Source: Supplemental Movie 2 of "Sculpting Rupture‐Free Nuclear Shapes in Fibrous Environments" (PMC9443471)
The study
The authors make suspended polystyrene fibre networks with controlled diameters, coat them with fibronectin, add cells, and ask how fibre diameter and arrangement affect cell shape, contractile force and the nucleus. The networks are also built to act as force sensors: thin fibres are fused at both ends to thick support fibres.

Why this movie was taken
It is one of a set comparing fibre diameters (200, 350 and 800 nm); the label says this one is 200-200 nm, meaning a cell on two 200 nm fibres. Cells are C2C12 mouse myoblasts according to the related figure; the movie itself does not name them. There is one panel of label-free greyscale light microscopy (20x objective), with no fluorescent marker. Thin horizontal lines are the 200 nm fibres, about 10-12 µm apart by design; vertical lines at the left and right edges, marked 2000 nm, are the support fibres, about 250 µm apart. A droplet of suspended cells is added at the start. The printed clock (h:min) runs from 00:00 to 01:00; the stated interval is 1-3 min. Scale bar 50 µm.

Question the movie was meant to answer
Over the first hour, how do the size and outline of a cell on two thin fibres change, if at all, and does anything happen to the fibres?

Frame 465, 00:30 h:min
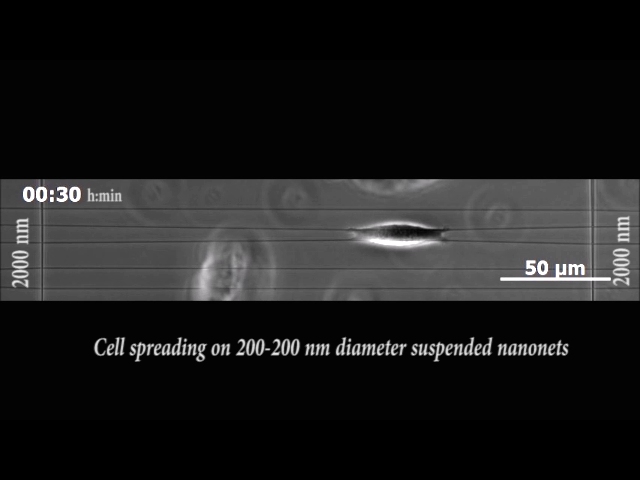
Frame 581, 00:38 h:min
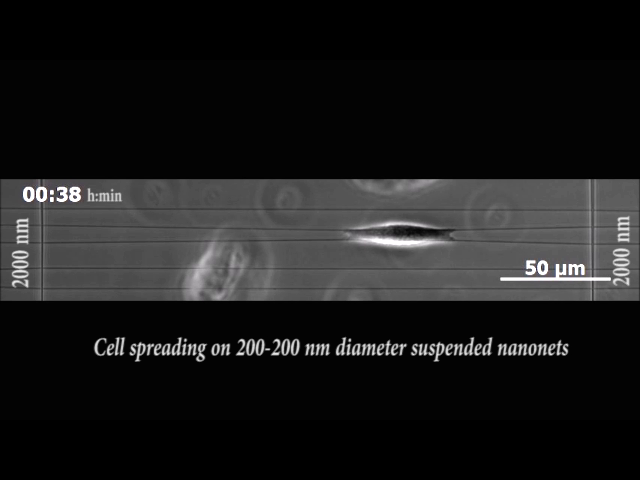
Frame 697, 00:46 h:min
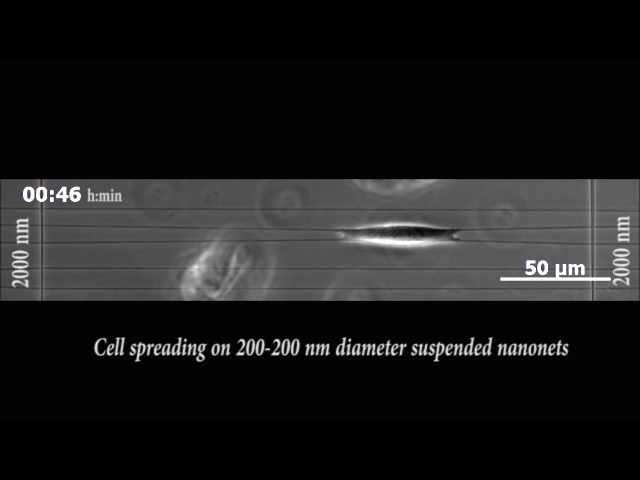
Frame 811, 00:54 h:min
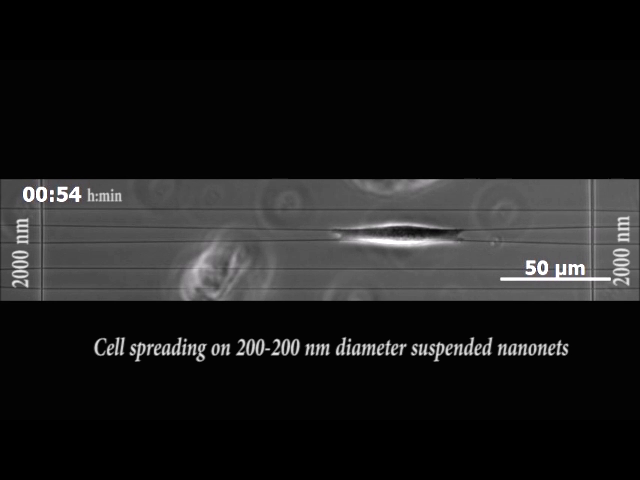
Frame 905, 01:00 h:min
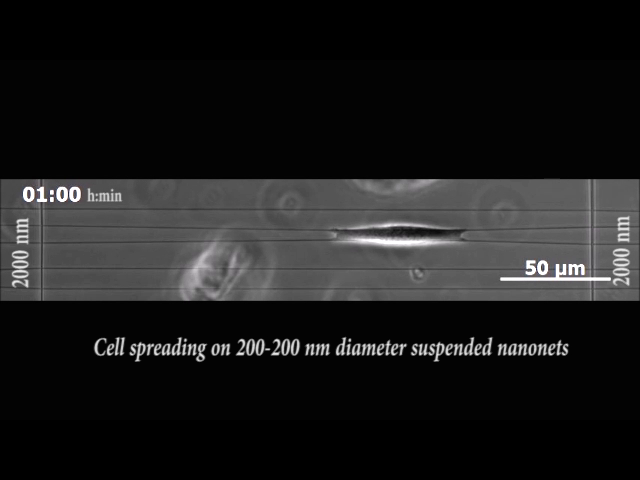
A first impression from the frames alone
Fibre closing stops at about 00:33, yet the cell lengthens for 27 more minutes. In the frames, fibre spacing at the tips falls to about 4.5 µm by 00:33 and stays there, while length grows from about 48 to 61 µm. The stop in deflection is therefore not a stop in spreading. Three explanations fit, all inferred. (1) Actomyosin tension has balanced the fibre's restoring pull. (2) Force is still creeping up, because holding the same deflection from anchors nearer the supports needs more load. (3) Closing is blocked mechanically because the cell body, perhaps the nucleus, sits between the fibres. The notes do not consider the third. If it holds, deflection would saturate as a force readout, which matters because the nets serve as force sensors.

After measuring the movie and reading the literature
Gap at cell tips stalls; pull may creep
In one filmed cell hanging on two thin fibres, the gap between the fibres at the cell's tips stops narrowing after about half an hour while the cell goes on lengthening, but the fibres beyond one tip still steepen slightly, so the pull has probably slowed rather than been blocked by the cell body, although neither force nor the nucleus was measured.

A cell on two 200 nm fibres draws them together as it stretches. The first reader saw closing stop at about 00:33 while the cell kept lengthening, and asked whether the nucleus was blocking the fibres. Force, nucleus and myosin could not be tested here; what follows about cause is inference from one cell.

Seen: the tip gap falls from 7.8 to about 4.6 um by 00:33, then changes by 0.0017 +- 0.0012 um per minute. Length still grows, 48 to 62 um at the main threshold, less and unevenly at stricter ones. But the fibres have not fully stopped. On the right, clear of the tip, spacing falls a further 0.31 um and flank slope rises 14%; on the left the rise is only 2%. Unloaded neighbours and support-end gaps are constant. The flat tip gap is partly the result of measuring at a point that slides outward along inclined fibres.

Inferred: for a taut fibre, load follows flank slope, so the same gap held nearer a support needs more pull. Slow creep of force fits this cell and the paper's mean 200 nm curve, which rises to 60 minutes. Against it, three other cells that stalled show flat or slightly falling slopes afterwards, so simple balance is a strong rival.

A wedged body is less likely but not excluded. The dark line taken for the upper fibre crosses the cell almost straight, whereas an outward push should bow it. My minimum search favoured that line, another trace arced outward along the halo, and a 0.5 px bow could hide a sizeable load. The outline narrows at two of three positions. One 350 nm cell pauses, then closes again, and an 800 nm cell stalls near 10 um.

Repeats are few. Of five other cells measured, one stalls at about 00:29 and visibly lengthens, two stall late, one pauses and one never stalls. No general stall time can be claimed.

The paper plots area and force against time (Figs 1d, 2c); I found no tip-gap trace, and Figs 4-7 and supplementary pages were not opened. Its force fit uses the fibre's deflected shape, so a constant tip gap alone would not saturate the sensor. Distinct time courses of force and spreading are known on pillars (PMC2581916). What remains is a modest single-cell detail.

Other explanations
1. Balance at truly constant force (explanation 1), about 30%. For: flat left flank here; 3 of 3 stalled other cells have flat or slightly falling slopes. Against: right-flank rise here, 0.00025 +- 0.00003 per min. It differs from the best account only in degree.

2. Cell body or nucleus wedged between the fibres (explanation 3), about 15% as main cause. The decisive test, a nuclear label or myosin inhibition during the stall, was not possible.
Against:
- A dark line taken to be the upper fibre crosses the cell nearly straight. In raw averaged profiles at 00:54-01:00 a minimum lies at rows 230-231 in the columns inspected, x = 345-455; fitted late bow about 0.3 px, none at 00:33-00:37. Caution: the a check fit picked the minimum nearest y = 230, which favours straightness. The strongest-ridge trace instead arcs out by about 3 px; I read that as the halo's foot, not the fibre.
- Body width falls 11.7 to 10.9 um at x = 400 and 10.5 to 9.7 at x = 380, but not at x = 420 (10.1 to 10.0).
- c3 closes again after its pause, and the 800 nm cell stalls near 10 um rather than 4.6, so there is no common stop distance.
Left open: by the string model a 0.5 px bow could hide about 40% of net load; the lower fibre is lost in halo; the 800 nm cell shows small positive bows (0.1-0.5 px) up to about 00:45, including when barely attached.

3. Artefact, about 5%: controls are flat. The tip-gap plateau is partly a moving-reference effect, because the tip slides outward along inclined fibres.

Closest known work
Nearest: PMC9443471 (source, opened). Same: assay, spreading and force time courses. Left as new: only the single-cell detail that tip gap is constant while flank slope and length still change, in one cell.

PMC2581916 (opened, passages): force on pillars jumps 5-fold at the start of late spreading, then falls 40% over 15 min to a steady value. Same: force and spreading follow distinct time courses. Differs: isotropic spreading on pillars, force relaxes.

PMC7374753 (opened, passages): fibre-network force sensors with beam fitting; concerns lateral protrusions, no spreading plateau in the passages read.

PMC12557527, PMC9982589, PMC5809563: search results only, not opened. The search covers titles and abstracts of open papers; the older nanonet papers cited in Methods were not found there.

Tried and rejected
- Strongest second-derivative ridge as the inner fibre path: gave a 3 px outward arc; attributed to the bright halo's foot and replaced by local minima. This is a judgement, and the replacement search favoured y = 230.
- Automatic length in Movie 3: detector failed (0-45 um); those lengths and gap-at-tip values discarded. Only right-flank slopes were used; left flanks not fitted.
- Movie 1: left fixed-column gap keeps falling from about 00:26 to 00:45 (41.5 to 39.6 px at x = 20) while the right is flat at 37-38 px; the right tip later reaches the measured columns, and fibre diameter is not stated. Not counted, though its left side speaks against a general stall.
- Lower 800 nm cell not measured; Movie 5 viewed only.
- No absolute force: tension of this net not available.

